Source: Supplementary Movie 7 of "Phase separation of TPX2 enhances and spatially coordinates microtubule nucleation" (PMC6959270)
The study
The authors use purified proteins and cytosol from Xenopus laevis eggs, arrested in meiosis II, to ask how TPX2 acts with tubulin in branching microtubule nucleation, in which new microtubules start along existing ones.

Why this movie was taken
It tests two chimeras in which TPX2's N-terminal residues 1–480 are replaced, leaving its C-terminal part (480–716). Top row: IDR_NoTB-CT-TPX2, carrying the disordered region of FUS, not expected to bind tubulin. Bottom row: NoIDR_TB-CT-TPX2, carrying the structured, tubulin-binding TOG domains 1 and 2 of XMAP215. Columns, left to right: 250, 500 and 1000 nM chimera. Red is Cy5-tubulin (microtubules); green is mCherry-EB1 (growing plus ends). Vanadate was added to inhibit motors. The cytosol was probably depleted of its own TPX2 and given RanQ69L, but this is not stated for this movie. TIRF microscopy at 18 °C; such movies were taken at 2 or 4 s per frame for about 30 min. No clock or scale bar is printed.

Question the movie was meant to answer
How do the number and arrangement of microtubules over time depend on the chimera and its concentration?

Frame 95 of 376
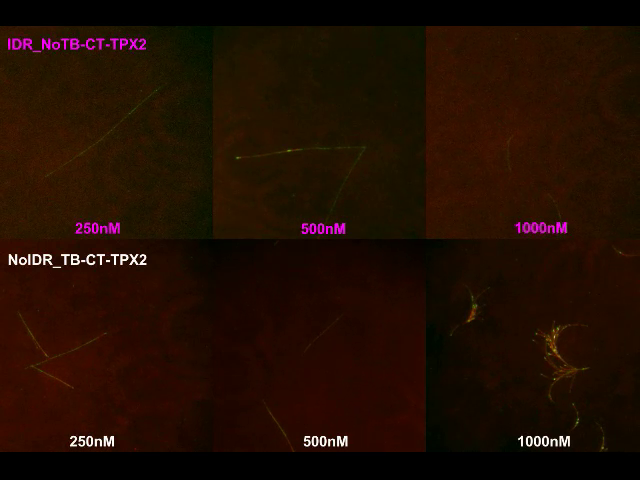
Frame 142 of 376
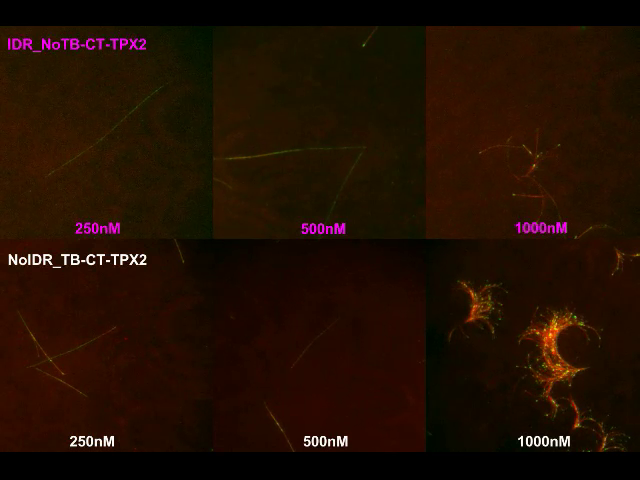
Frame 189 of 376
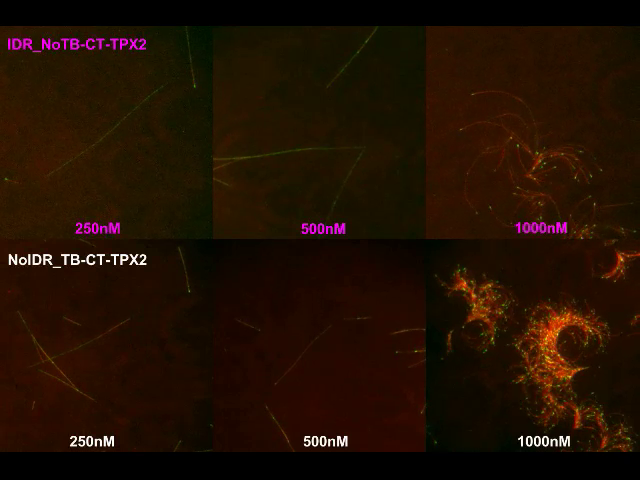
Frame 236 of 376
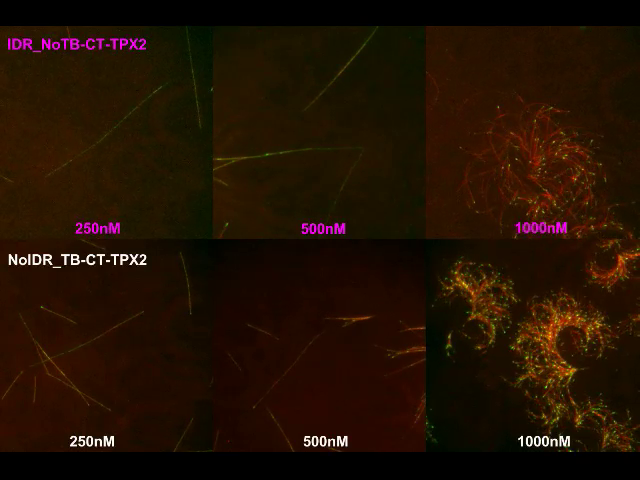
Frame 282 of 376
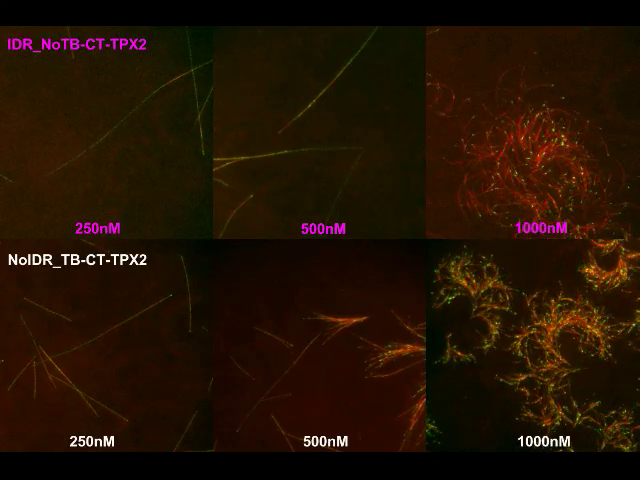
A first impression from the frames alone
A round hole stays nearly empty at about the same place while the network fills in around it. Seen: the main crescent wraps a round, almost microtubule-free zone by about frame 95. A ring-shaped gap at roughly the same position is still recognisable at frames 332-376, smaller but not filled, although dense branching surrounds it and only faint arcs enter. Inference: either the polarity of the curved mothers points nearly all daughters away from the hole, so the branching geometry keeps it empty, or something on the glass (a bubble, droplet or passivation patch) excludes microtubules and guides the arc. The first would be a self-organised property of curved branching and the second an artefact that also explains local curvature. The notes do not discuss the hole.

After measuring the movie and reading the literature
A microtubule-free hole mostly fills; another opens
In one panel, the round gap beside a curved, branching microtubule cluster is real at first, but growing tips enter and fill most of it, a small core is entered and then clears again, and a second gap opens where microtubules had been dense, so a fixed obstacle on the glass is an unlikely cause.

The test that would have supported a self-protecting hole came out against it. At the same distance from the network, the concave side of the arc filled about as fast as, or faster than, the convex side in 3 of 3 panels measured. The threshold is permissive, but nothing shows that curved branching keeps a hole empty. Branch angles were not measured, and there is no brightfield or second focal plane.

The early hole itself is real. Its rim fits a circle of about 26 px, growing tips inside are about ten times sparser than in the network, and the field does not drift. Tips at the rim run along it in one sense, as expected when daughters leave a curved mother at a shallow angle with the same polarity.

The claim that it stays nearly empty needs correcting. Curled microtubules appear inside from about frame 155, and tip density in the original circle reaches nearly that of the network by the end: 2.22 against 2.35 per 100 px2. What is recognisable at frames 313-349 is a core of about 9 px, 13 px from the early centre. Tips entered this core between frames 150 and 300, then it cleared. A stricter intensity threshold finds the core only at frame 358, and a ridge measure misses both late holes although they are visible.

Of the two late holes, one opened on dense ground. Just to the left of the first, tip density fell from 2.97 at frames 150-180 to 0.04 at 330-355. Tips there tend to circulate in the opposite sense, but loosely, and few were tracked. A permanent obstacle does not explain that hole, and no clear mark lay at the first hole's site beforehand. A small weakly repelling patch under the core is not excluded.

In two comparable panels the early hole did not persist: the concave side of a CT-TPX2 arc was covered by frame 100 and that of the C-shaped start in Movie 8 by frame 110. Covered ground later thinned again in the CT-TPX2 panel, inside and outside alike. Curved arcs therefore do not need the TOG domains; their cause is untested.

I infer that late bundling or loss of microtubules reopens ground, at about 60%; lifting out of the imaged layer is the main rival. The source figures that show this experiment, Fig. 5 and Supplementary Fig. 6, contain rates and counts only, and the passages searched do not mention gaps. Shallow branching is published in PMC6519983. What is left as new is one hole opening in a dense network, in one panel.

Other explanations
1. Fixed object on the glass (bubble, droplet, passivation patch), about 10%. For: the residual core stays in one place over frames 313-349. Against: no clear prior mark in frames 2-30 (83rd percentile of random discs); most of the zone fills; comets enter the core at 150-300; the second hole opens on formerly dense ground. A weakly repelling patch under 9 px is not excluded.
2. Microtubules lifting out of the TIRF layer, about 20%. For: one focal layer is imaged, so a late dark patch could be microtubules out of range; this would fit both late holes. Against: EB1 dots are seen in the zone at the same focus earlier. Cannot be excluded.
3. Local exhaustion of tubulin, EB1 or chimera, or general thinning, about 10%. For: in Movie 6 cover falls inside and outside the arc alike (1.00/1.00 at frame 150 to 0.63/0.70 at 260, 8-14 px band). Against, in the TOG panel: EB1 density in the network stays at 2.3-2.6.
4. Drift, repeated frames: excluded. Uneven haze does affect intensity thresholds, so EB1 counts are used for the main claims.

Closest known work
PMC6519983 (Thawani 2019, eLife), opened in passages: the nearest. Same: Xenopus extract, vanadate, TIRF, Ran and TPX2; branches leave at a shallow angle (median 0 deg, s.d. 9 deg), preferentially near the minus end. This predicts rim-parallel comets on a curved mother. Differs: it treats plus ends as growing straight, and the passages read do not discuss curved mothers or gaps. Left as new: only that a hole can open on dense ground in such a network, seen once with comet counts.
PMC10284841, PMC10881172, PMC10284871: openings of abstracts only, not opened; no hole or curvature mentioned there.
Other searches found no match; the search covers titles and abstracts only.

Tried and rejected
Ridge-energy measure: found neither late hole although both are visible, so it fails its positive control; reported as adverse but not relied on. First matched-distance test: uneven illumination put the empty interior near threshold; repeated with correction with the same direction, still weak. Circle fits in low-concentration panels are unreliable (r 47 px fitted to crossing straight microtubules at 250 nM), so no curvature-versus-dose claim. Pre-existing mark: none clear. No micron scale, as the movie has no scale bar.

